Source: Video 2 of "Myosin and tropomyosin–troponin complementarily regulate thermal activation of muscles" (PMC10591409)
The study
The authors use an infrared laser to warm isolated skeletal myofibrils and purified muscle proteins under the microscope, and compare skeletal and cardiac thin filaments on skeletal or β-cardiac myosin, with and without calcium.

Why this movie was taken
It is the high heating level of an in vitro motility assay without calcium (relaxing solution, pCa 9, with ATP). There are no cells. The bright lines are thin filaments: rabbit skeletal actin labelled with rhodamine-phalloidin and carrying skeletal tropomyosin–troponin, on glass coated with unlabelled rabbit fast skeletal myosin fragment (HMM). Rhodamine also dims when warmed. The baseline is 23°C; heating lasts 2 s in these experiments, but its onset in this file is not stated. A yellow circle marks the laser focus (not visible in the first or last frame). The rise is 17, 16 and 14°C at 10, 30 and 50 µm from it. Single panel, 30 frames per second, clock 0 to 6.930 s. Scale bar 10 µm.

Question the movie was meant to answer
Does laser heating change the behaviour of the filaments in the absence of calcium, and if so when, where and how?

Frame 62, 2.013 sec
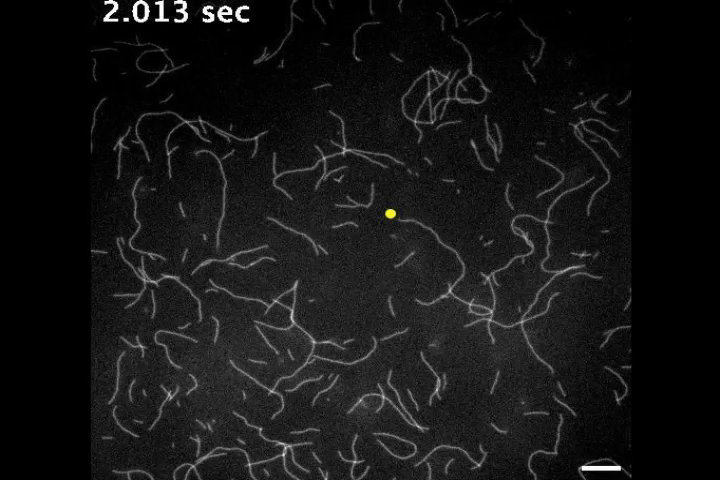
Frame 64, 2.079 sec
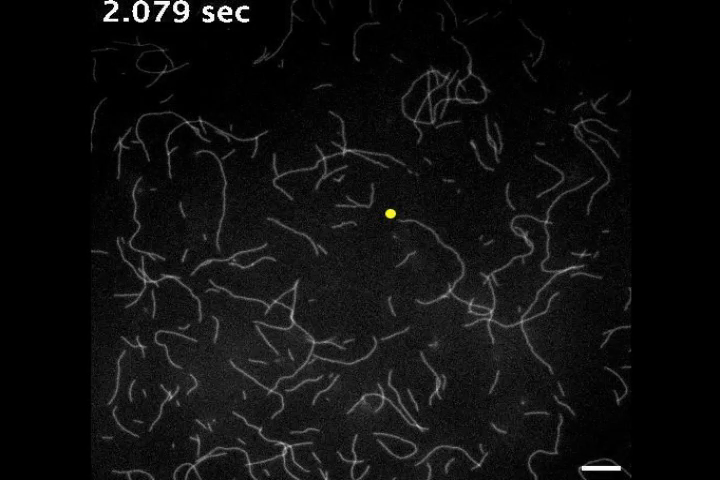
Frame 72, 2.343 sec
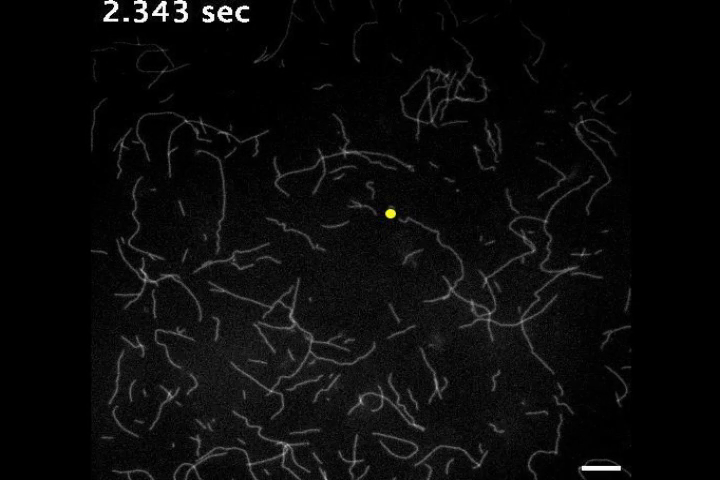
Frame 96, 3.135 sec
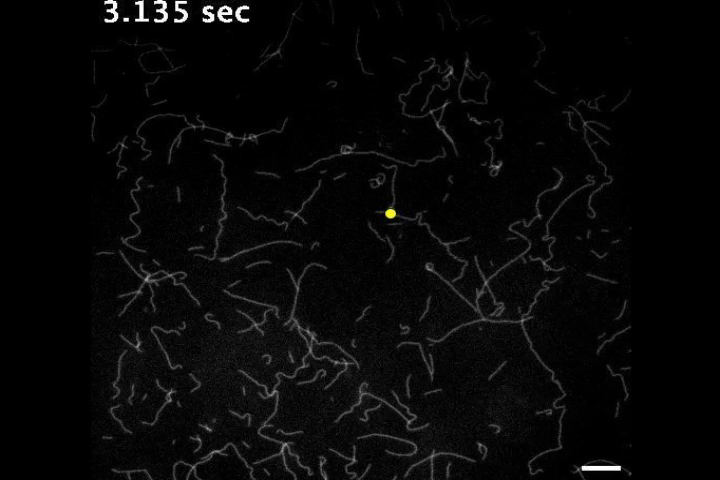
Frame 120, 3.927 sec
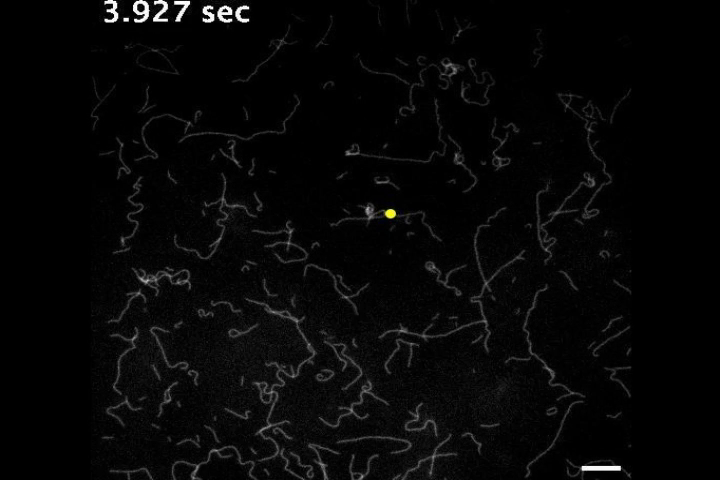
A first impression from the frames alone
Calcium-free activation falls off far more steeply with distance than the calibrated temperature does. The stated rise drops only from 17 to 14°C between 10 and 50 µm. Free filaments nevertheless go from about 15–20 µm/s near the focus to 5–9 µm/s at 35–65 µm and 3–5 µm/s farther out. The matching movie with calcium shows little fall-off, so motor temperature alone does not explain it. The regulatory block probably loosens steeply and cooperatively over a few degrees. Neighbours at similar distances also differ, some running and others only buckling in place, which suggests filament-to-filament variation in threshold, regulatory coverage or anchoring.

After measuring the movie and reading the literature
Warmth switches on calcium-free muscle filaments steeply
Without calcium, muscle filaments slide several times faster near the laser focus than far from it, although the far region is only about 5 degrees cooler, and the paper itself already measures and plots this steep dependence on temperature.

The first reader noticed that, without calcium, thin filaments near the laser focus run fast and distant ones crawl, although the temperature falls by only a few degrees. In this movie that is real. After correcting the squeezed pixels, 9 of 11 directed track segments within 35 µm reach 8 µm/s late in heating, against 2 of 24 beyond 50 µm. The tracker does not invent this: planted filaments of uniform speed came back in 153 of 160 cases with no decline. The fall-off is still there in the last half second, so it is not just late warming of the outer field. Against the published temperature map the slope is Q10 10.4 (6.3-18.2).

The controls are mixed and should be read first for what they cannot say. With calcium (V5) I see no trend, but my tracker recovered only 11 of 160 planted filaments in that crowded movie, so I cannot claim an absence of decline. Distant filaments there do run fast, 42 of 62. Medium heating (V3) shows no decline in 20 directed tracks, only a weak one over all 70. Cardiac filaments (V6) do decline, 16 of 21 near against 16 of 28 far, but their late-window slope is uncertain (Q10 2.3, 0.8-7.0). Low heating (V4) moves nothing, 0 of 39. Rhodamine dims only slightly more near the focus, so a hidden steep gradient is unlikely. My speeds are about a third lower than the authors', unexplained.

The best reading is that warmth loosens the tropomyosin-troponin block over a few degrees. That motor temperature alone is insufficient rests mainly on the paper's own data, not on my V5 tracking. Cooperativity and dissociation are untested here. Some neighbours differ, and one about 15 µm from the focus hardly moves, but threshold cannot be told from anchoring or uneven myosin, which the authors allow for.

None of this is new. The authors turned distance into temperature and plotted speed: Q10 8.2 without calcium, 1.2 with it, 1.4 for bare actin (Fig. 2; Tables S1-S3). The mobile fraction, 14% at 31°C and 100% at 35°C, is fitted with a Hill curve (Fig. S3; Table S7). The proposed mechanism is Fig. 4, and the earlier cardiac version is reviewed in PMC7179743. The finding is correct in this movie and already the source paper's central result, so I score it low.

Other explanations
1. The real gradient is much steeper than stated. Against: local dimming is shallow, and with calcium 42 of 62 distant filaments run fast. About 3%; a per-filament dye thermometer could not be run because of black level and bleaching.
2. Motor temperature dependence alone. Against: paper's F-actin and calcium Q10 of 1.2-1.4 and Table S3 ratios. My own V5 tracking cannot decide it. No unregulated-actin movie is offered. About 3%.
3. Slow heating of the outer field. For: distant unfiltered medians rise 0.9, 1.8, 3.2 µm/s over the three heating windows. Against: the decline persists in frames 106-119; the paper gives a plateau at about 0.5 s and measures after 1 s; the within-filament change is not significant (p=0.12, n=16). About 10% as a contributor.
4. Uneven myosin or dead heads. For: isolated non-moving filaments. Against: the decline recurs in V6. About 10% as a contributor to the scatter; not separable here.
5. Tracking or pixel-aspect artefact in the main movie. Against: planted uniform speeds give no decline, 153 of 160 recovered. Under 2%.

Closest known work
PMC10591409 (source; opened): the same result, pooled over hundreds of measurements and plotted against temperature instead of distance.
PMC7179743 (review by the same group; passages opened): summarises Ishii 2019, cardiac regulated filaments without calcium going from 0 to 14.5 µm/s between 25 and 40.8°C on skeletal HMM; same phenomenon, cardiac regulatory proteins. It also summarises Brunet 2012, activation above about 43°C with human cardiac proteins.
PMC3303698 (Brunet 2012): tried, not in the open collection; known only through the review.
PMC5983754: seen in search only, not opened.
Left as new: nothing established. Filament-to-filament variation is unplotted in the parts I read, but is confounded here.

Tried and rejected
V5 as a no-decline control: withdrawn after planted filaments were mostly not recovered (11 and 21 of 160).
V3 as a repeat: directed tracks show no decline (rho 0.08, n=20); V3's own Q10 is uninformative (1.9, CI 0.2-67).
Collapse of main and V3 on one temperature curve: at 33.5-35.5°C directed medians are 2.8 (n=12) and 4.3 µm/s (n=18); too sparse to test.
Speeding-up of individual filaments during heating: not significant in main, V3 or V6; no V5 result.
Length dependence of residual speed: not significant in main (rho -0.26, p=0.11); rho -0.63 in V3, from a set with suspicious fast tracks.
Absolute temperature per filament from dimming: abandoned because of display black level, bleaching and moving filaments.
Mobile fraction from long tracks: unreliable, since the yellow dot was tracked and long tracks favour stuck filaments.

